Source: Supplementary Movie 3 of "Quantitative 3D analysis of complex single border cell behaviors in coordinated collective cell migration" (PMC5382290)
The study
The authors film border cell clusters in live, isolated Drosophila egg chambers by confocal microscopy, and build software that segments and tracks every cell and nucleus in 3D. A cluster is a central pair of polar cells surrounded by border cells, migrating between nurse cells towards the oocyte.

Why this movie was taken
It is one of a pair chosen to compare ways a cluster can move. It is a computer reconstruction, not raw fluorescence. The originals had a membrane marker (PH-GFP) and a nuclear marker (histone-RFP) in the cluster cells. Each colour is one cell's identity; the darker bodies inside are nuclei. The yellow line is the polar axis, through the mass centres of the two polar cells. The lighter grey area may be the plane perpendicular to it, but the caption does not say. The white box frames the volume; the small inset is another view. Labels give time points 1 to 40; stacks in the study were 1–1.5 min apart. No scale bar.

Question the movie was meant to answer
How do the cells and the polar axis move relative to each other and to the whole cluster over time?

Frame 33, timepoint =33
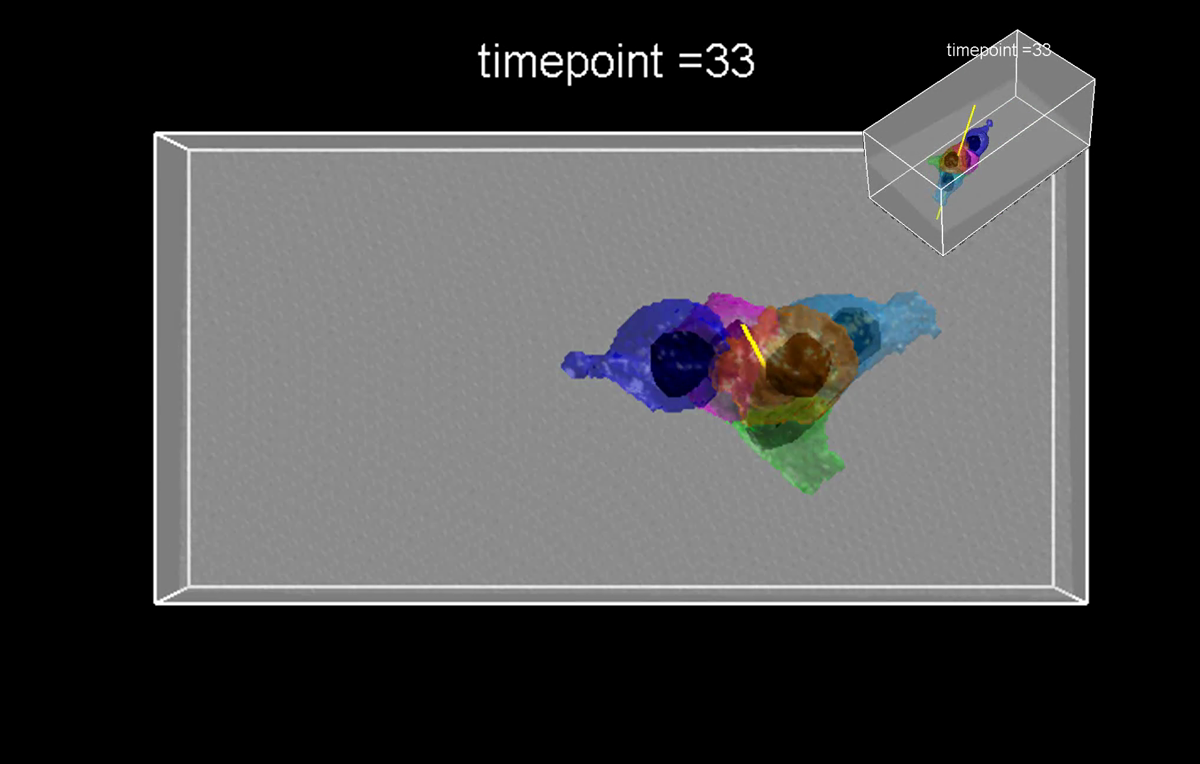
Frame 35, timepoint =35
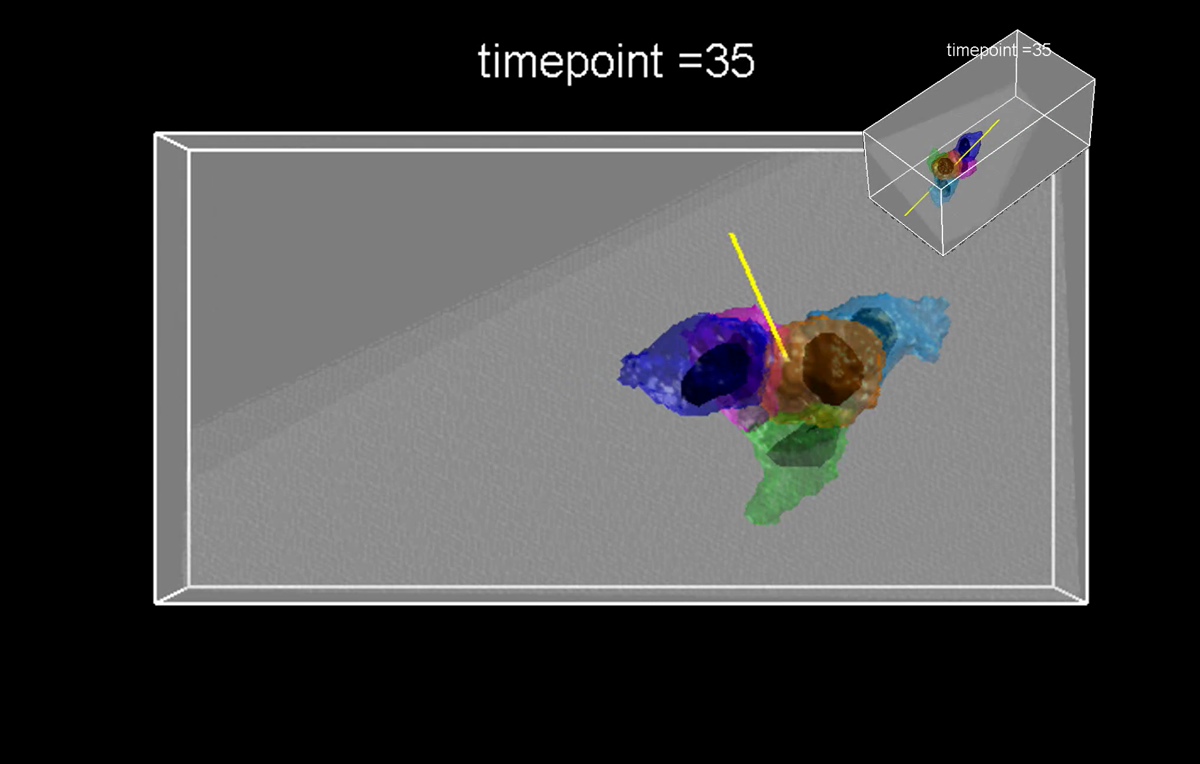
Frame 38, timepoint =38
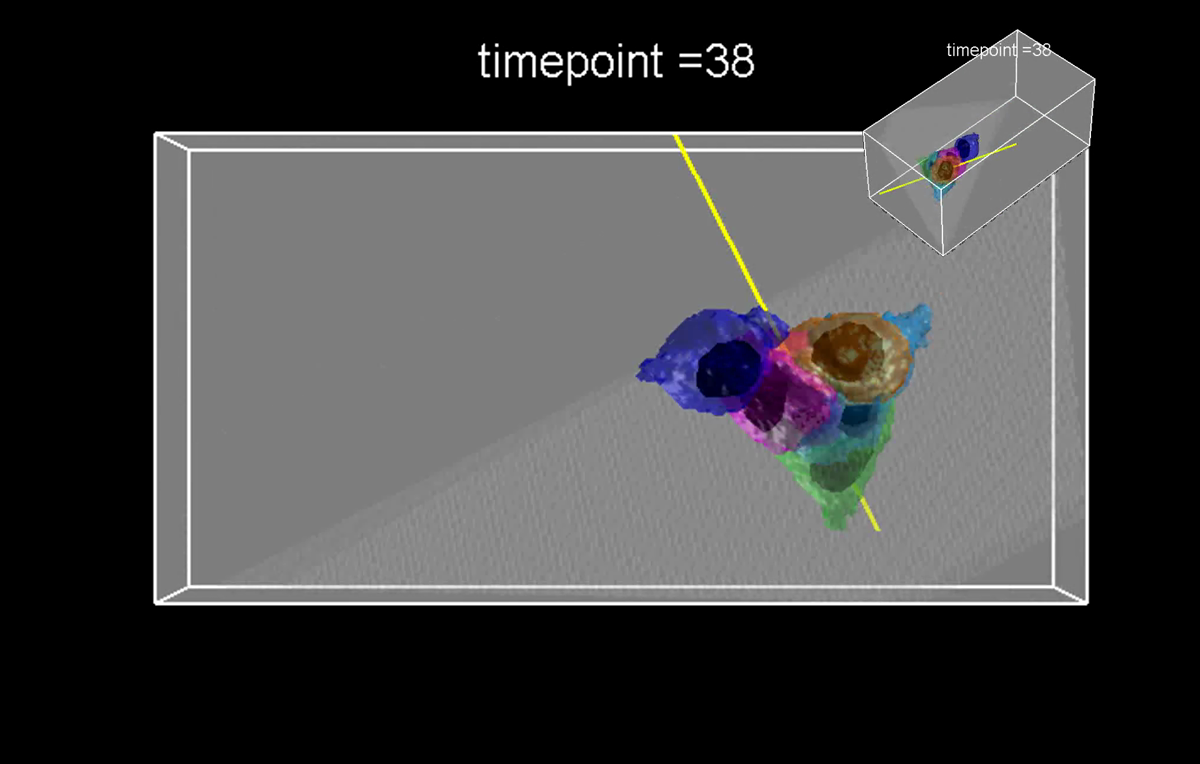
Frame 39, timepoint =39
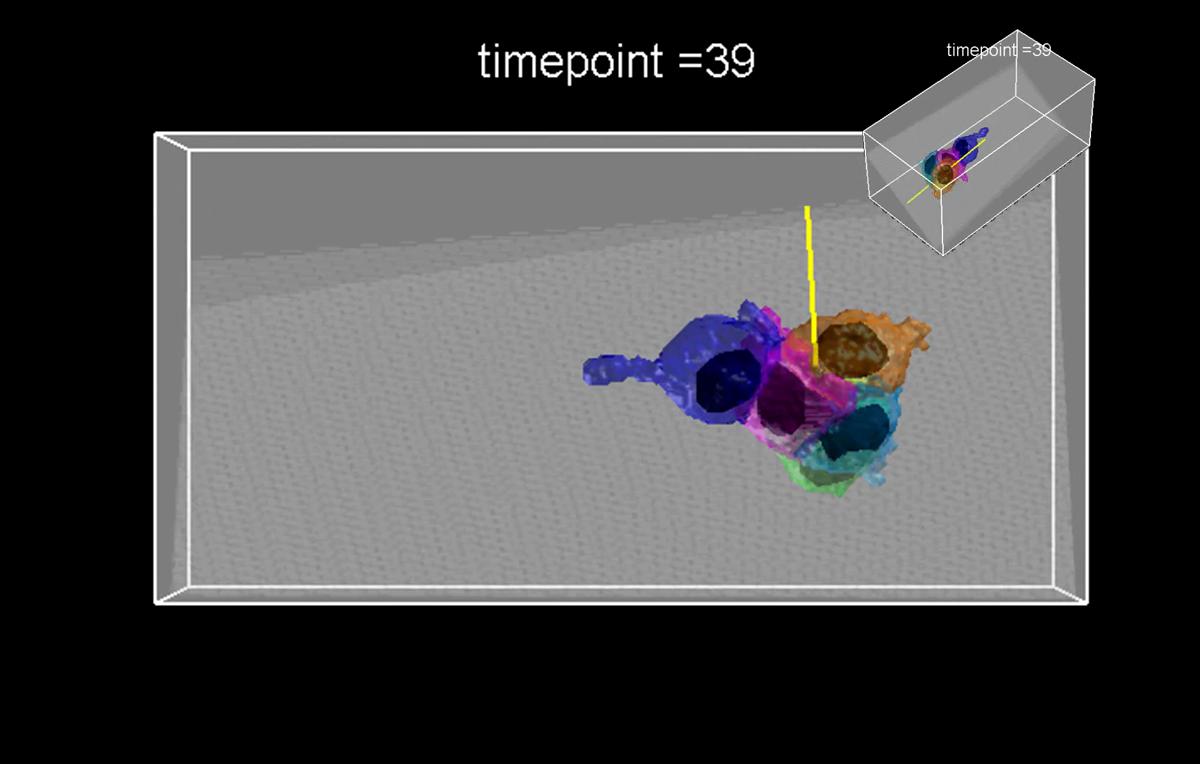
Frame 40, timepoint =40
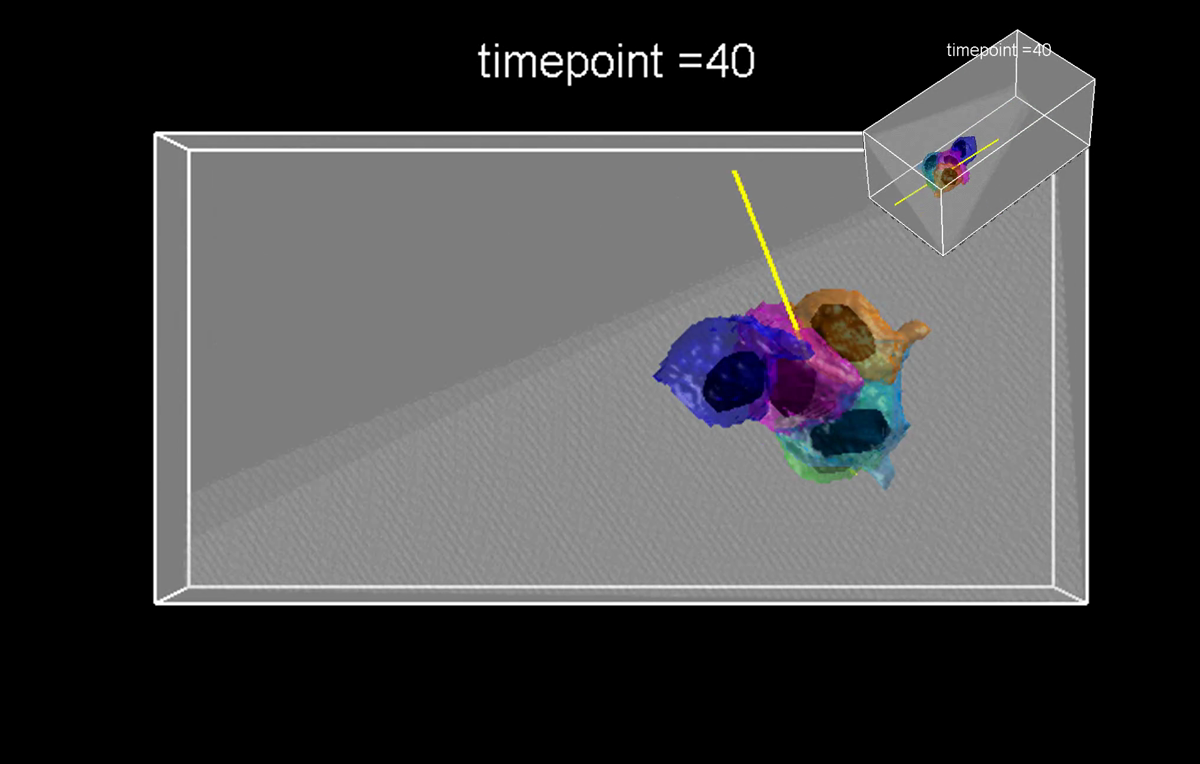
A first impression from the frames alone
The leader's nucleus moves sideways unusually fast as the leader loses sole hold of the front. Seen: at 36 the leader's nucleus is partly visible on one flank of the central cell. At 38 it is on the other flank, a lateral shift of roughly one and a half nuclear widths by eye. Most nuclei move only a small fraction of a width per time point, so this is an outlier. At 38 the leader's label is on both sides of the central cell, and at 39 its front lobe is gone. Inference: the cell body may be pulled quickly around a neighbour while still touching the front, or two labels were exchanged. A separate reconstruction of this cell made from the same segmentation would not be independent evidence against a label error. The cause of the simultaneous stall is unknown.

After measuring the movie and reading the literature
Leading cell's nucleus slips aside within minutes
In one film of a migrating cell group, the front cell's nucleus moves to the other side of a neighbour within about three to four minutes and that neighbour takes over the front; the estimated speed is within the bursts the authors plotted elsewhere, and the cause is untested.

Border cells migrate as a small cluster, and which cell leads can change. In this 'running' example one light-blue cell leads until the last few time points. The first reader noticed its nucleus crossing from one flank of the gold cell to the other between 36 and 38. This is one event in one cluster, and without the raw stacks neither cell identity nor boundaries can be tested.

The change of side is there, but its suddenness is partly a viewing effect. In the main view gold covers the nucleus: a rim shows at 36, nothing is segmented at 37, a lower piece shows at 38, and the whole nucleus only at 39. In the inset it is still in the front lobe at 37 and absent there at 38. Combining the views gives about 99 px over 36-38, or 4.4 um/min (3.3-5.8). The step 37-38 is about 7.5 um/min (4.3-11.4), but 36-37 is 4.0 (1.6-7.8); the ranges overlap and the positions were placed by eye. Blue and gold nuclei move about 11-12 px per step in 2D, at most 31-34. The paper reports bursts near 10 um/min, and Fig. 2d shows nuclear peaks of about 6-9 in another cluster.

A neighbour exchange at the front fits best, at about even odds. The leader's body reaches across behind gold before it leaves the front, and no nucleus is visible left there. Against this, gold moves up while leader and magenta move down, which also fits a twist of the cluster front. The still rear cell does not exclude a twist about the long axis; the polar axis, by eye similar at 35 and 40, speaks weakly against it. The topology metric that could decide was not run.

The loss of the front needs care too. Of the leader's lobe at 38, 72% is gold at 39 with the tip almost unmoved. Either gold filled the space, or one protrusion changed owner when a nuclear seed moved. Movie 11 shares the segmentation and cannot settle this.

The paper names and measures neighbour exchange and says leaders can end up at side or rear, but shows it in other clusters. Figs 3 and 5 show this cluster only before the event. Figs 1 and 6 were not opened. A handover was not shown to repeat in the three independent movies opened; Movie 7 does show shifts near one nuclear diameter per step. What is left is a new case of a known kind; the mechanism and the stall are untested.

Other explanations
1. Twisting of the cluster or its front about the long axis (about 22%). For: gold moves up while leader and magenta move down, and the leader comes nearer the viewer by about 66 px. Against: the polar axis, by eye in the main view, ends at 40 with a tilt close to that at 35 (it is near vertical at 39), and green passes behind the leader at 39-40. The still rear nucleus (721,381 to 727,380) is weak evidence, because a cell on the axis would not shift in a twist. I rated this too low in my first version.

2. Real exchange, but the front lobe is partly mislabelled (about 15%). For: 72% of the cyan lobe at 38 is gold at 39 with almost the same tip. Against: cyan was already shrinking and gold may have grown into the space.

3. Nuclear mis-segmentation or identity error (about 13%). For: Gaussian mixture with a fixed count, automatic one-to-one matching, manual annotation of the first stack only. Against: no spare nucleus at the front. Raw stacks could not be checked.

4. Occlusion alone: not enough, given the inset, but it exaggerates how sudden the shift looks.

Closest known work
Nearest opened: PMC5382290 (source). Same: neighbour exchange, leaders ending at side or rear, bursts of speed. New here: only that one such change occurs at the end of the movie shown as the running example. PMC13128136 (opened, passages): models the cluster as one body and omits intra-cluster rearrangements. PMC6718686 and PMC8129793: abstracts only, on leader protrusion restriction and on mutant tumbling. PMC4099007: not in the open collection.

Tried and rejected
Automated leader centroids at 35-38 give fragments only. An apparent jump at 15-16 was cell body picked up while the nucleus was occluded. Movie 11 was not counted as independent. Movie 6 was not tracked: distinct frames were listed only. The searches returned no report of leader nuclear shifts in border cells, which is weak evidence of absence.

